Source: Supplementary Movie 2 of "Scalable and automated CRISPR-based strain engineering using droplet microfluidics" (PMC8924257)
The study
The authors build a microfluidic chip with 100 separately addressable wells. Aqueous droplets carrying E. coli cells and DNA sit in oil containing a surfactant, are merged by electrowetting, and are then electroporated by a voltage pulse from electrodes patterned on the glass floor of each well. They use the chip for CRISPR-based gene editing.

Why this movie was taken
It is part of the tests of electroporation conditions, in which electrode gap (20 or 100 µm) and voltage were varied. Here the gap is 100 µm and the voltage 50 V; a companion movie uses 180 V with the same gap. The greyscale view is a single panel with no fluorescent marker described. The chip's electroporation pulses are described as exponential decay pulses. The paper does not say whether this particular droplet contains cells, which electrode metal was used, or when in the movie the voltage is applied. No clock or scale bar is visible in the first and last frames, and the frame interval is not given.

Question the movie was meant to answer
What visible effects, if any, does a 50 V electroporation have in the droplet at the electrodes, where do they occur, and how do they change with time?

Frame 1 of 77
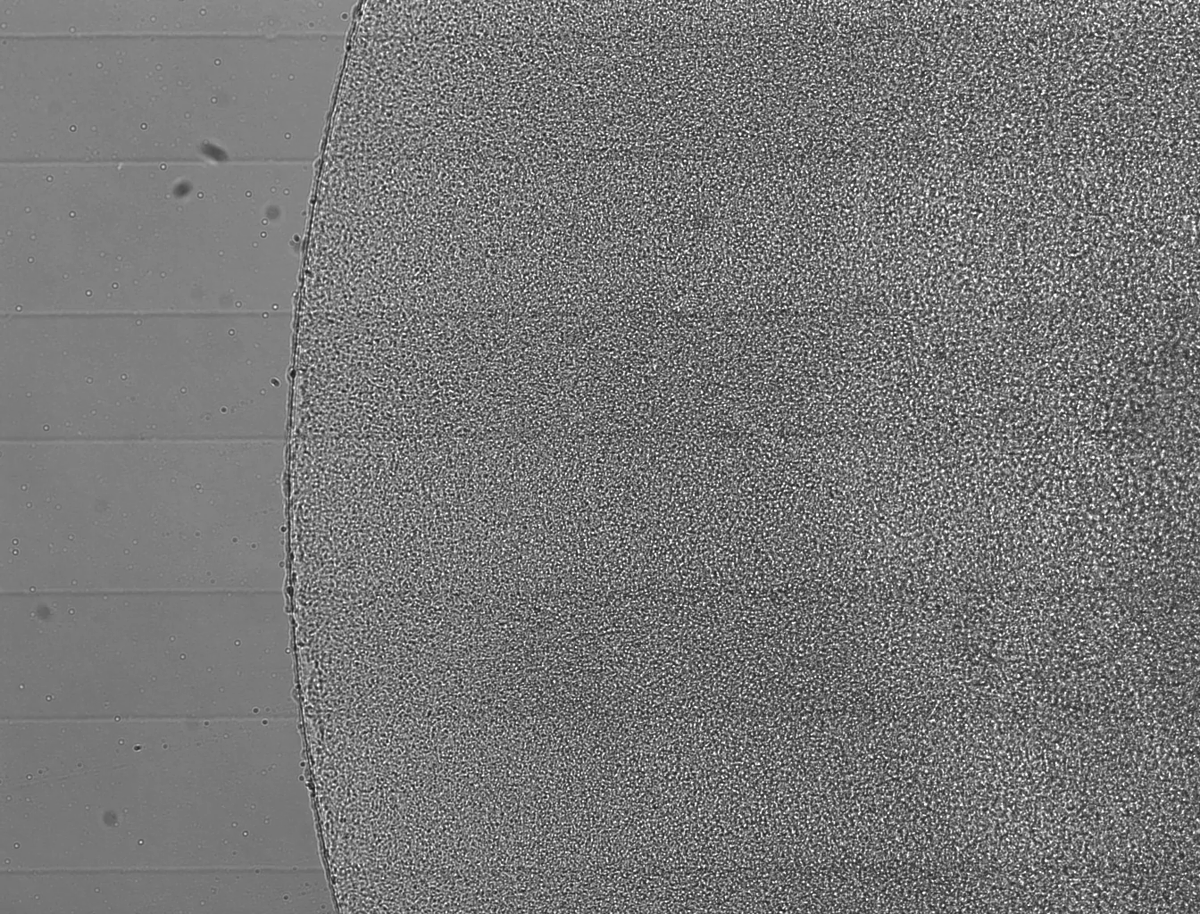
The droplet is an aqueous compartment in surfactant-stabilised oil, its curved interface crossing several parallel electrode edges on the glass floor. Its dense, fine granular texture, absent from the oil, is probably a packed suspension of E. coli a micrometre or two long. Single rods cannot be resolved here, but the authors' companion 180 V movie, apparently at higher magnification, does resolve rods in a similar suspension. The edges alternate between two spacings, as expected for electrode strips and gaps, and both kinds of band transmit light.

In electroporation, an external field charges each cell's membrane until transient aqueous pores open and DNA can enter; cells survive if the membranes reseal. Fifty volts across 100 µm gives a nominal 5 kV/cm. That is below the 12–18 kV/cm or so typical for E. coli in cuvettes, yet above the 3.65 kV/cm at which millisecond pulses permeabilised E. coli BL21 in a microchannel (PMC4759816), although coplanar electrodes concentrate the field at their edges and weaken it with height. Current can also heat the droplet and electrolyse water, so the edges are where effects should appear first.

For now the interface is smooth and intact and no bubbles line the edges, so this is probably the state before the pulse. The suspension is not quite uniform, though: its grain is already very weakly ordered from edge to edge in the wider bands, and the narrower bands are slightly darker. An earlier field exposure might have left this, but electrode optics could contribute. Pores themselves would be invisible here.

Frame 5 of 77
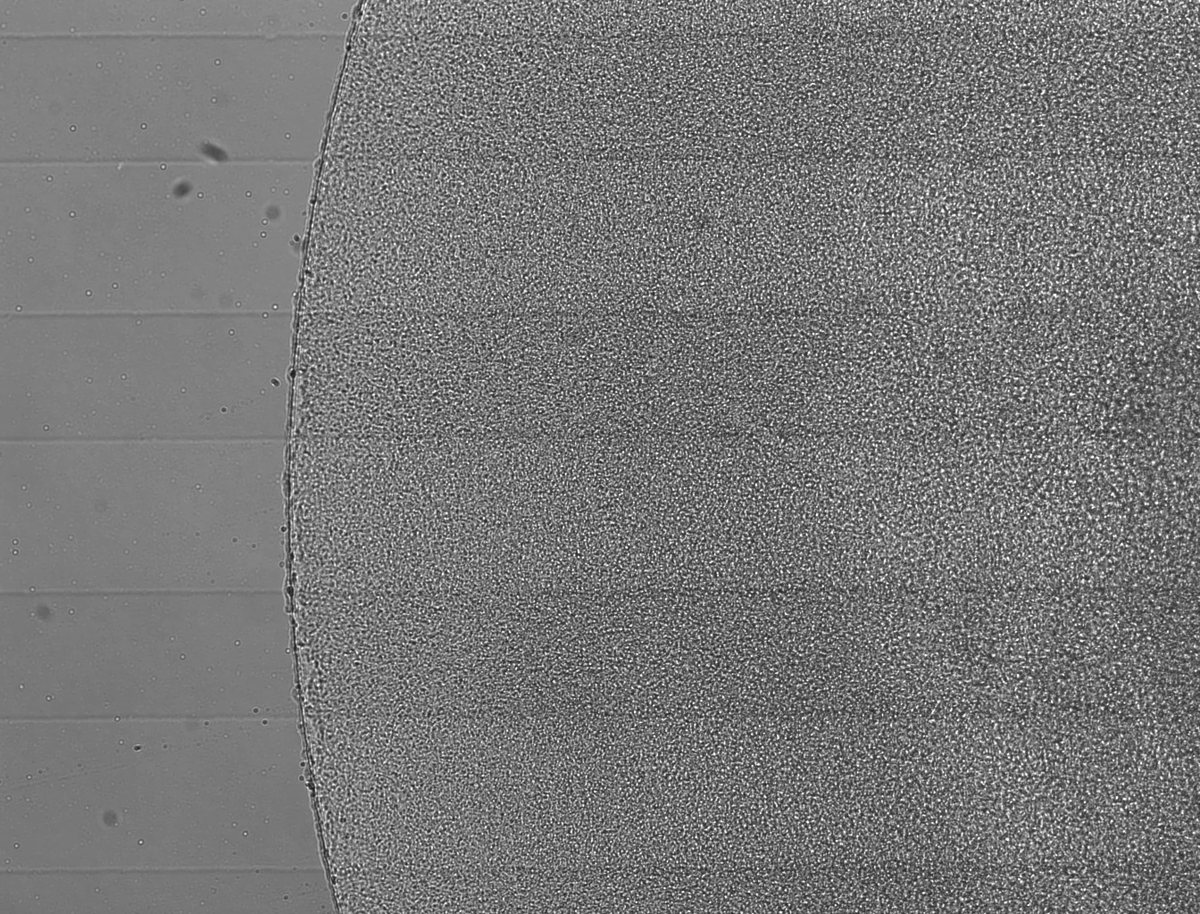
The droplet has not responded in any clear way. No gas bubbles have formed along the electrode edges, and the interface keeps its position and curvature, so nothing so far indicates vigorous electrolysis or electrowetting movement.

The suspended particles, probably E. coli, are not fixed in place: the fine grain rearranges from frame to frame without any common direction. Brownian jostling would explain this, perhaps with some swimming, though competent cells washed for electroporation often swim poorly.

By the end, the grain inside the droplet looks slightly softer, and the narrower bands may stand out as a little darker than the wider ones. If this strengthens and stays locked to the electrodes, it would suggest that cells or solution are beginning to respond to a field there. For now the change is too weak to separate from focus or exposure drift, and it does not establish that the voltage is on.

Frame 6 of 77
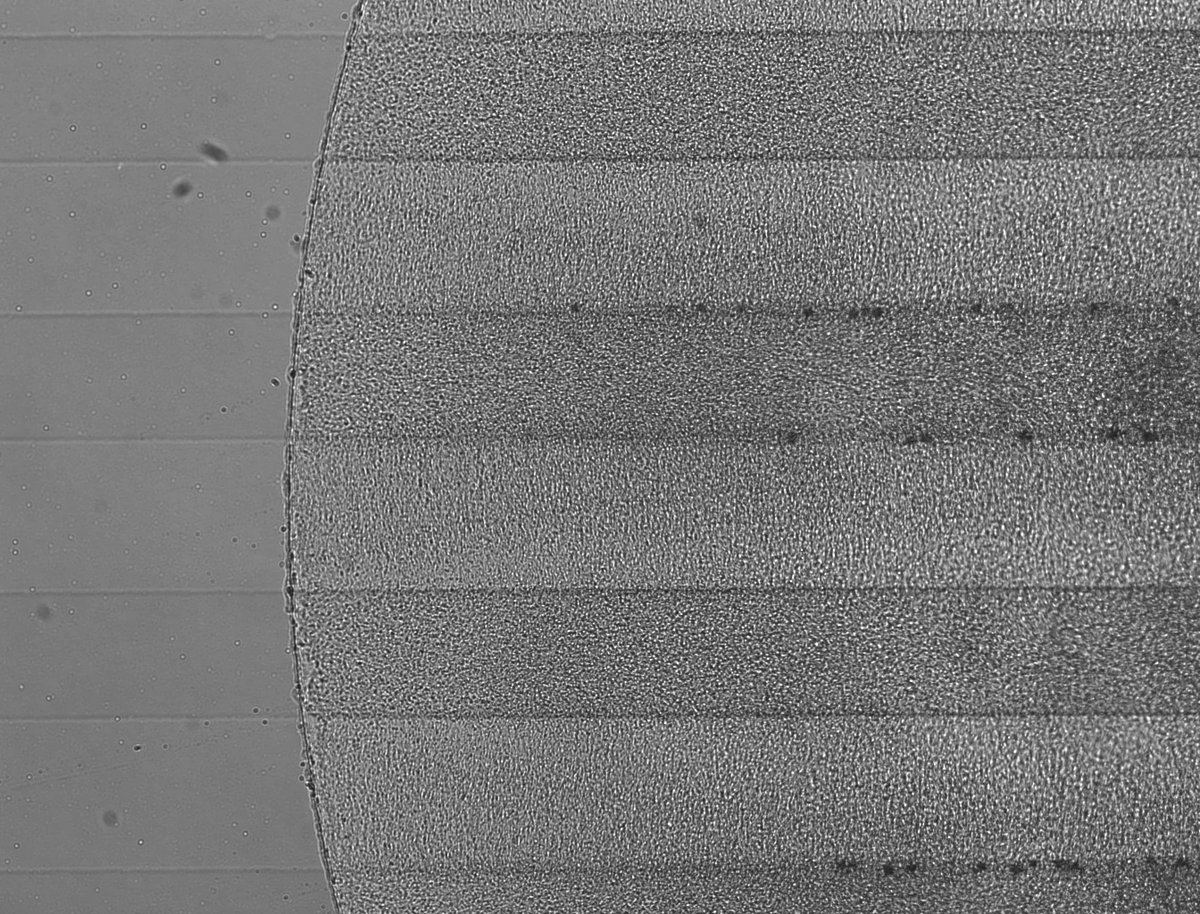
The droplet is now responding to an electric field, so the voltage has very probably come on within this frame step, replacing almost the whole grain pattern at once. In the wider bands the grain lines up from edge to edge, while over the narrow bands it streaks weakly along the strips, perhaps smeared by flow. This marks the wide bands as gaps and the narrow ones as electrodes, with rod-shaped E. coli probably polarising and turning along the field. The faint banding one frame earlier resembles this pattern, but the grain had not yet moved, so it may be video carry-over.

The suspension also shifts sideways. Each gap brightens beside one electrode and grades to slightly darker beside the other, and only the electrodes on the darkened side, alternate strips, darken themselves. Alignment fills the gaps almost evenly, so it cannot explain this gradient; cells have probably been swept toward the darkened electrodes. In the companion 180 V movie, resolved rods thin out beside one electrode and the suspension darkens around the other, which carries bubbles.

Dark spots line both edges of the darkened strip and the visible edge of the next but one. The authors describe small bubbles at this setting, so these are very probably electrolytic gas on electrodes of one polarity. Hydrogen would suggest cathodes, but E. coli are negatively charged (PMC13298883) and would migrate to anodes unless flow carries them, so polarity stays open. The interface holds, and poration itself remains unseen.

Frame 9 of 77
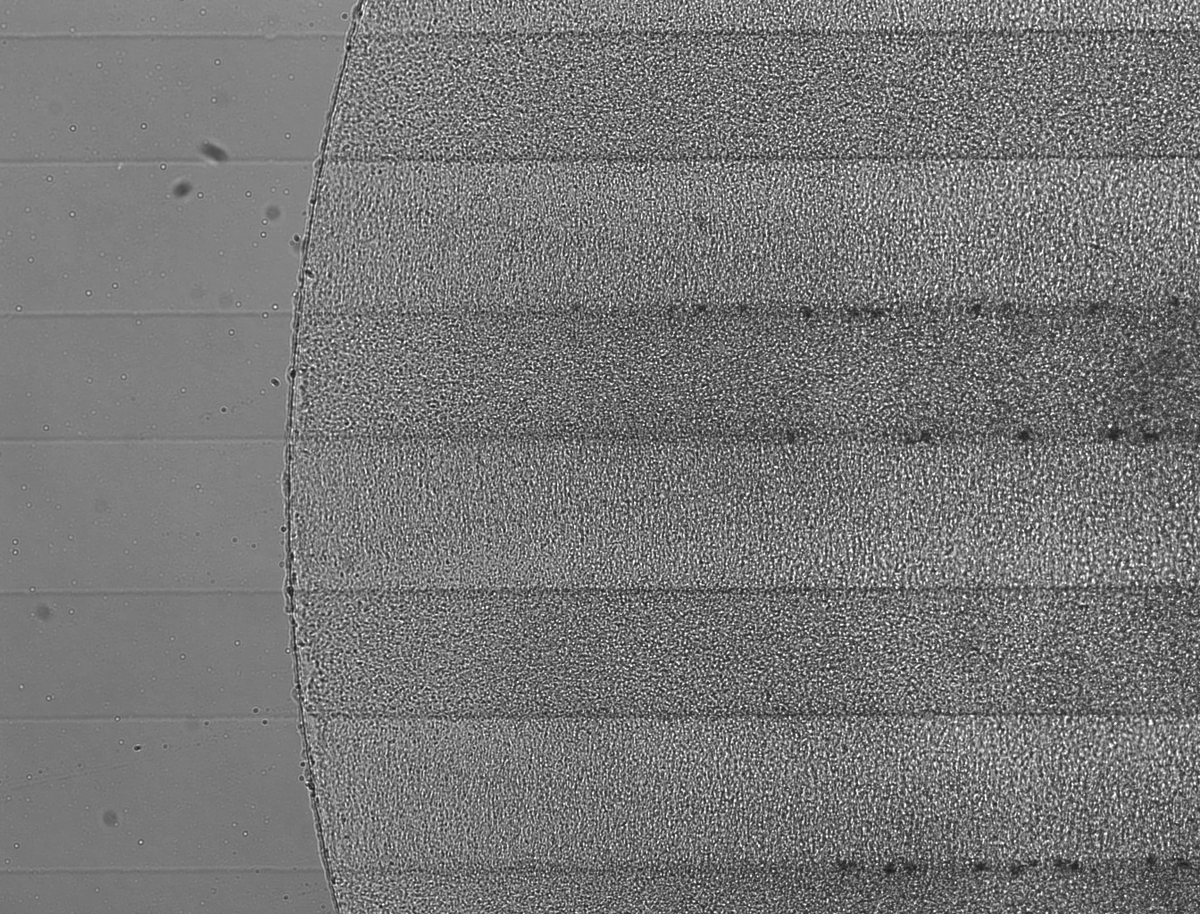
The droplet is relaxing after the initial jolt, as expected if the exponential-decay pulse has largely died away, though the voltage is not recorded here. Over the narrow bands the streaks along the strips fade within one to three frame steps. Motion outlasts them: the suspension over the spot-flanked strip keeps sliding along the electrode, deeper into the droplet, slowing from about 0.5 to 0.2 µm per frame if the wide bands are the 100 µm gaps. Such a decaying drift is probably fluid set moving electrically or by heating.

In the gaps, the suspension edges back very slightly toward the spot-free electrodes, opposite to the shift inferred at onset. The edge-to-edge alignment fades only a little. If these are E. coli rods, Brownian rotation, slowed by crowding, would randomise them gradually once the field weakens; a residual field could also hold them.

The dark spots stay pinned to the same edges, with no obvious new ones, and several smaller ones shrink, as expected of micrometre-scale gas bubbles redissolving after electrolysis slows. The brightness gradient across each gap and the darkening of the spot-flanked strip barely change, which fits displaced cells: they diffuse too slowly to return over these few frames. The interface remains intact.

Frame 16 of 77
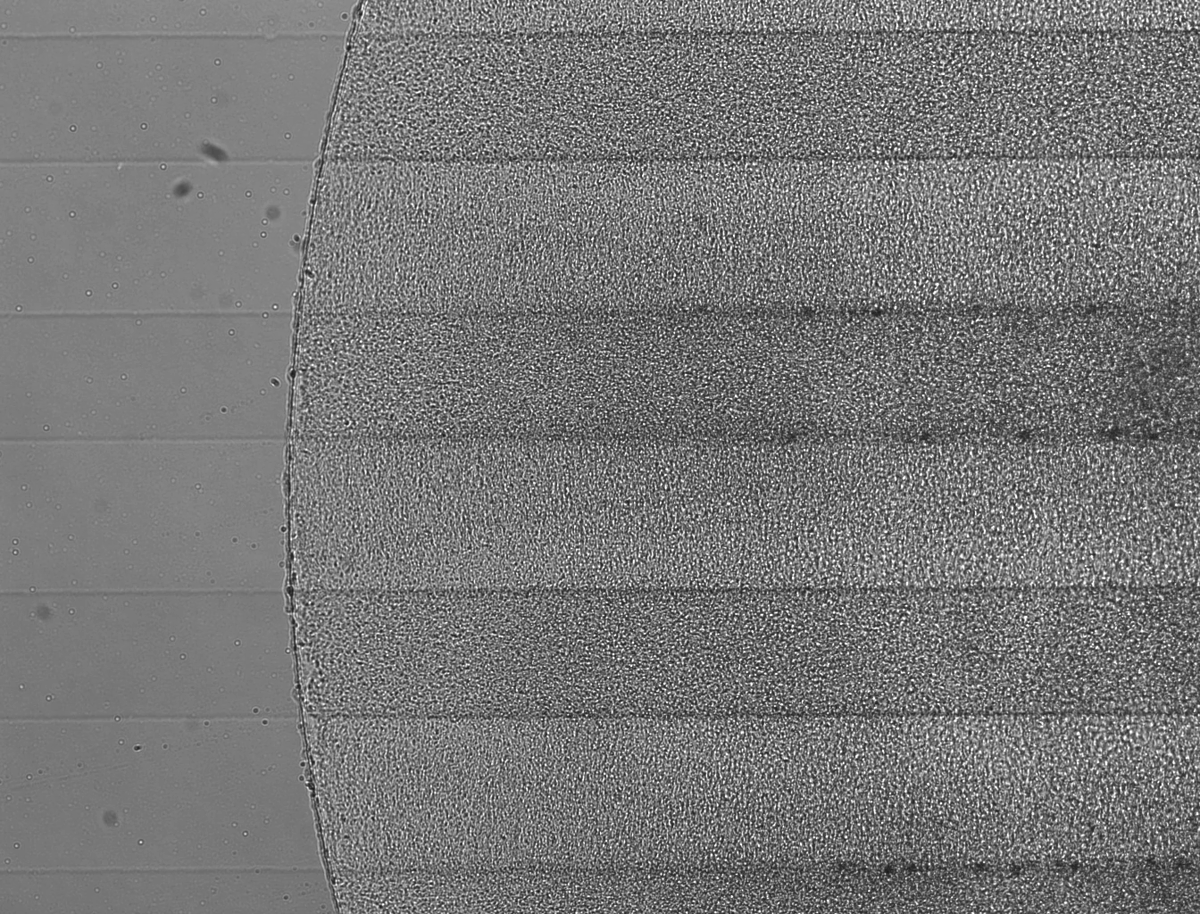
The droplet keeps recovering, with no sign of a second pulse. The bubbles shrink steadily in place, their spots losing about a quarter of their contrast over this interval. The smallest nearly vanish, while the largest remain as weaker dots at the same edges. This strengthens the gas reading: surface tension raises the pressure inside a tiny bubble and drives its gas back into solution, smallest first.

The suspension is calming too. Its grain, which was changing quickly just after the pulse, now rearranges almost as slowly as before it, although material over the spot-flanked strip still creeps along the electrode. Edge-to-edge alignment in the gaps weakens only slightly, so reorientation is slow, or a weak field lingers.

The spot-flanked strip lightens a little, while the bright zones beside the spot-free electrodes barely change. Rods tipped upright over the metal should have darkened every electrode, yet the spot-free strips never darkened, so cells displaced toward one polarity explain the pattern better. A coarse, darker patch over the spot-flanked strip was faintly present before the pulse, which only deepened it.

The interface stays intact. None of this shows whether membranes opened or resealed.

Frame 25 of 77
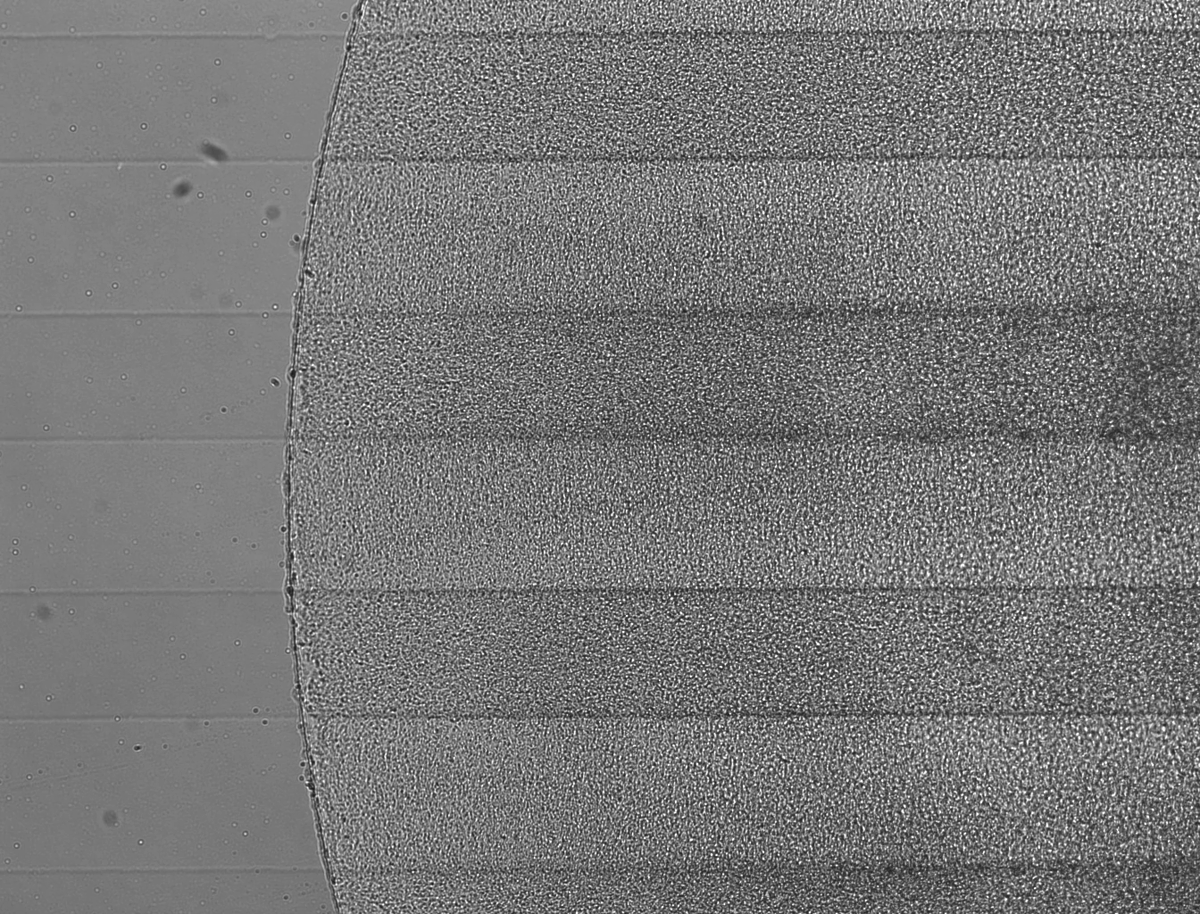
The gas is still dissolving. The spots along one edge of the flanked strip are down to about a third of their initial contrast and those along the other to about half, fading in place without drifting or merging, with little sign of new electrolysis to replenish them.

A diffuse dark haze is emerging along the same edges as the compact spots fade. Gas alone does not explain it well. Cells swept against these electrodes at onset would remain there, and some may also have been altered by pH or the concentrated field; which pH change to expect depends on the polarity, still unknown. The older dark patch over the spot-flanked strip also remains. Nothing here shows lysis.

Away from those edges, little changes: the gaps keep most of their edge-to-edge alignment and stay bright beside the spot-free electrodes. If the grain is E. coli, crowding may be holding neighbouring rods in line, since free cells typically reorient within seconds; a weak residual field remains possible. The interface is intact.

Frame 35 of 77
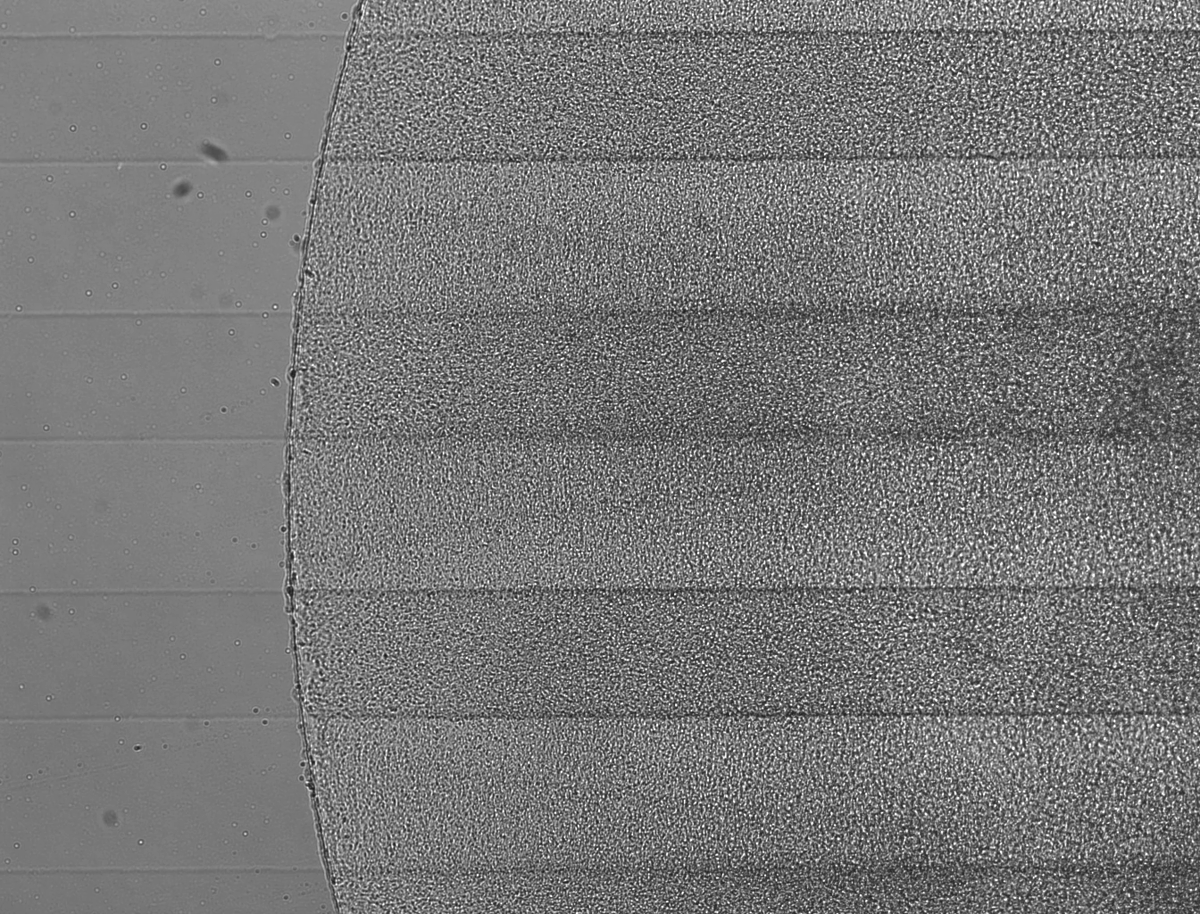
The last bubbles disappear into the edge haze about 30 frames after they formed, and nothing suggests a further pulse. The authors' caption gives these bubbles about 3 s, so each frame spans roughly 0.1 s, and real times can be estimated.

If the wide bands are the 100 µm gaps, the haze is only about 10 µm across. Hydroxide, acid or heat would diffuse out of such a layer in a fraction of a second, yet it has outlasted the pulse by about 3 s. It therefore more likely marks cells that were gathered or altered there than a lingering pH zone. The bright zones beside the spot-free electrodes are just as persistent, as expected if they are thinned of cells: a micrometre-sized bacterium would need many minutes to diffuse a few tens of micrometres.

Edge-to-edge alignment in the gaps has dropped by a third to a half since onset but remains. This fits rods slowly losing a shared orientation, with no sign of a strong field realigning them, and it is separate from the brightness pattern, which barely relaxes. The interface stays intact; membrane resealing and cell survival cannot be judged here.

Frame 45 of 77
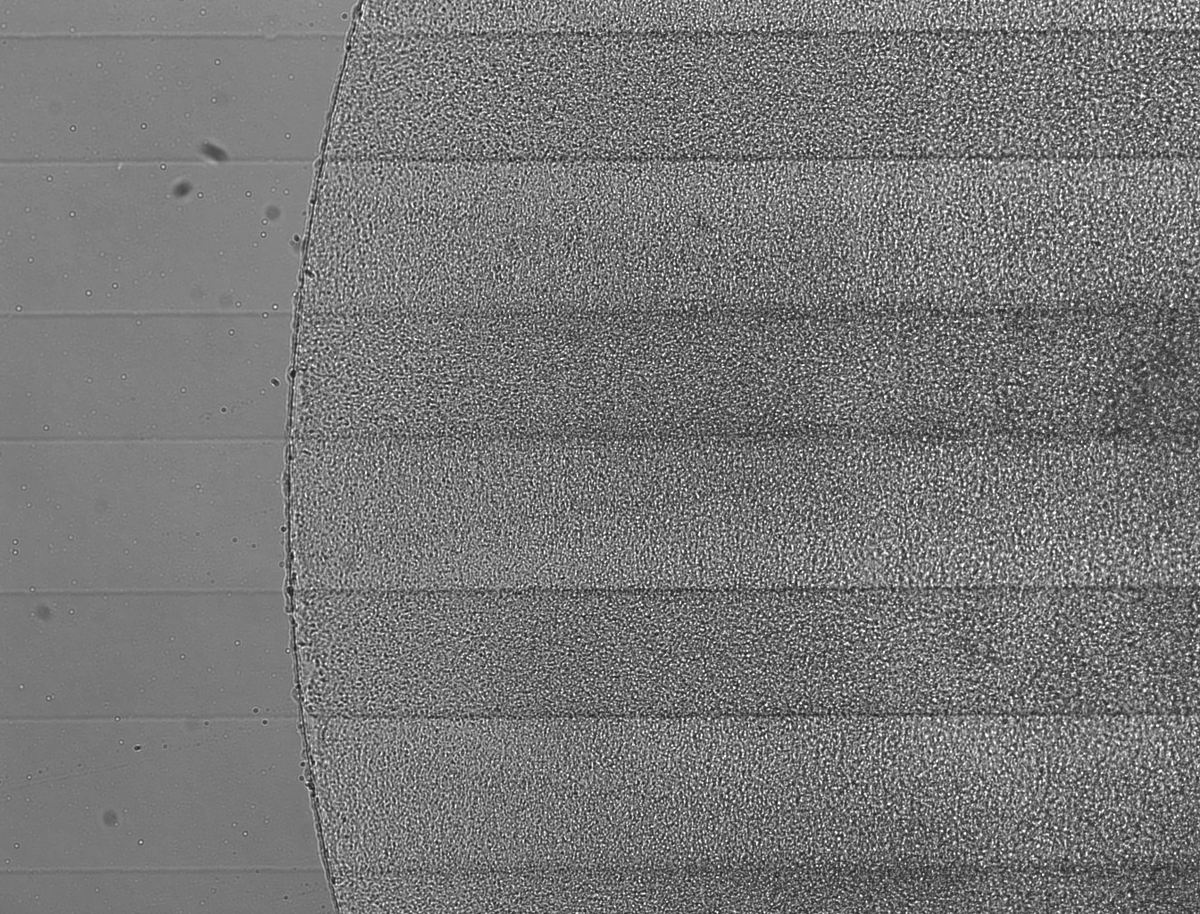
The droplet barely changes over this interval, so the fast response is over and what remains is slow recovery. No new spots line the electrode edges, and the interface holds, giving no sign of a further pulse or renewed electrolysis. The haze along the spot-flanked edges softens only slightly and does not visibly spread, while the dark patch stays over the same strip. This still fits gathered or altered cells better than gas, though lysis cannot be judged.

The gaps keep some edge-to-edge alignment, and the narrow bands stay darker, while across the oil the same strips and gaps look almost equally bright. The lasting contrast therefore lies mainly in the suspension, not the electrodes. If these are E. coli, crowded rods are probably losing their shared orientation slowly; a weak residual field or cells stuck to the floor could also preserve it.

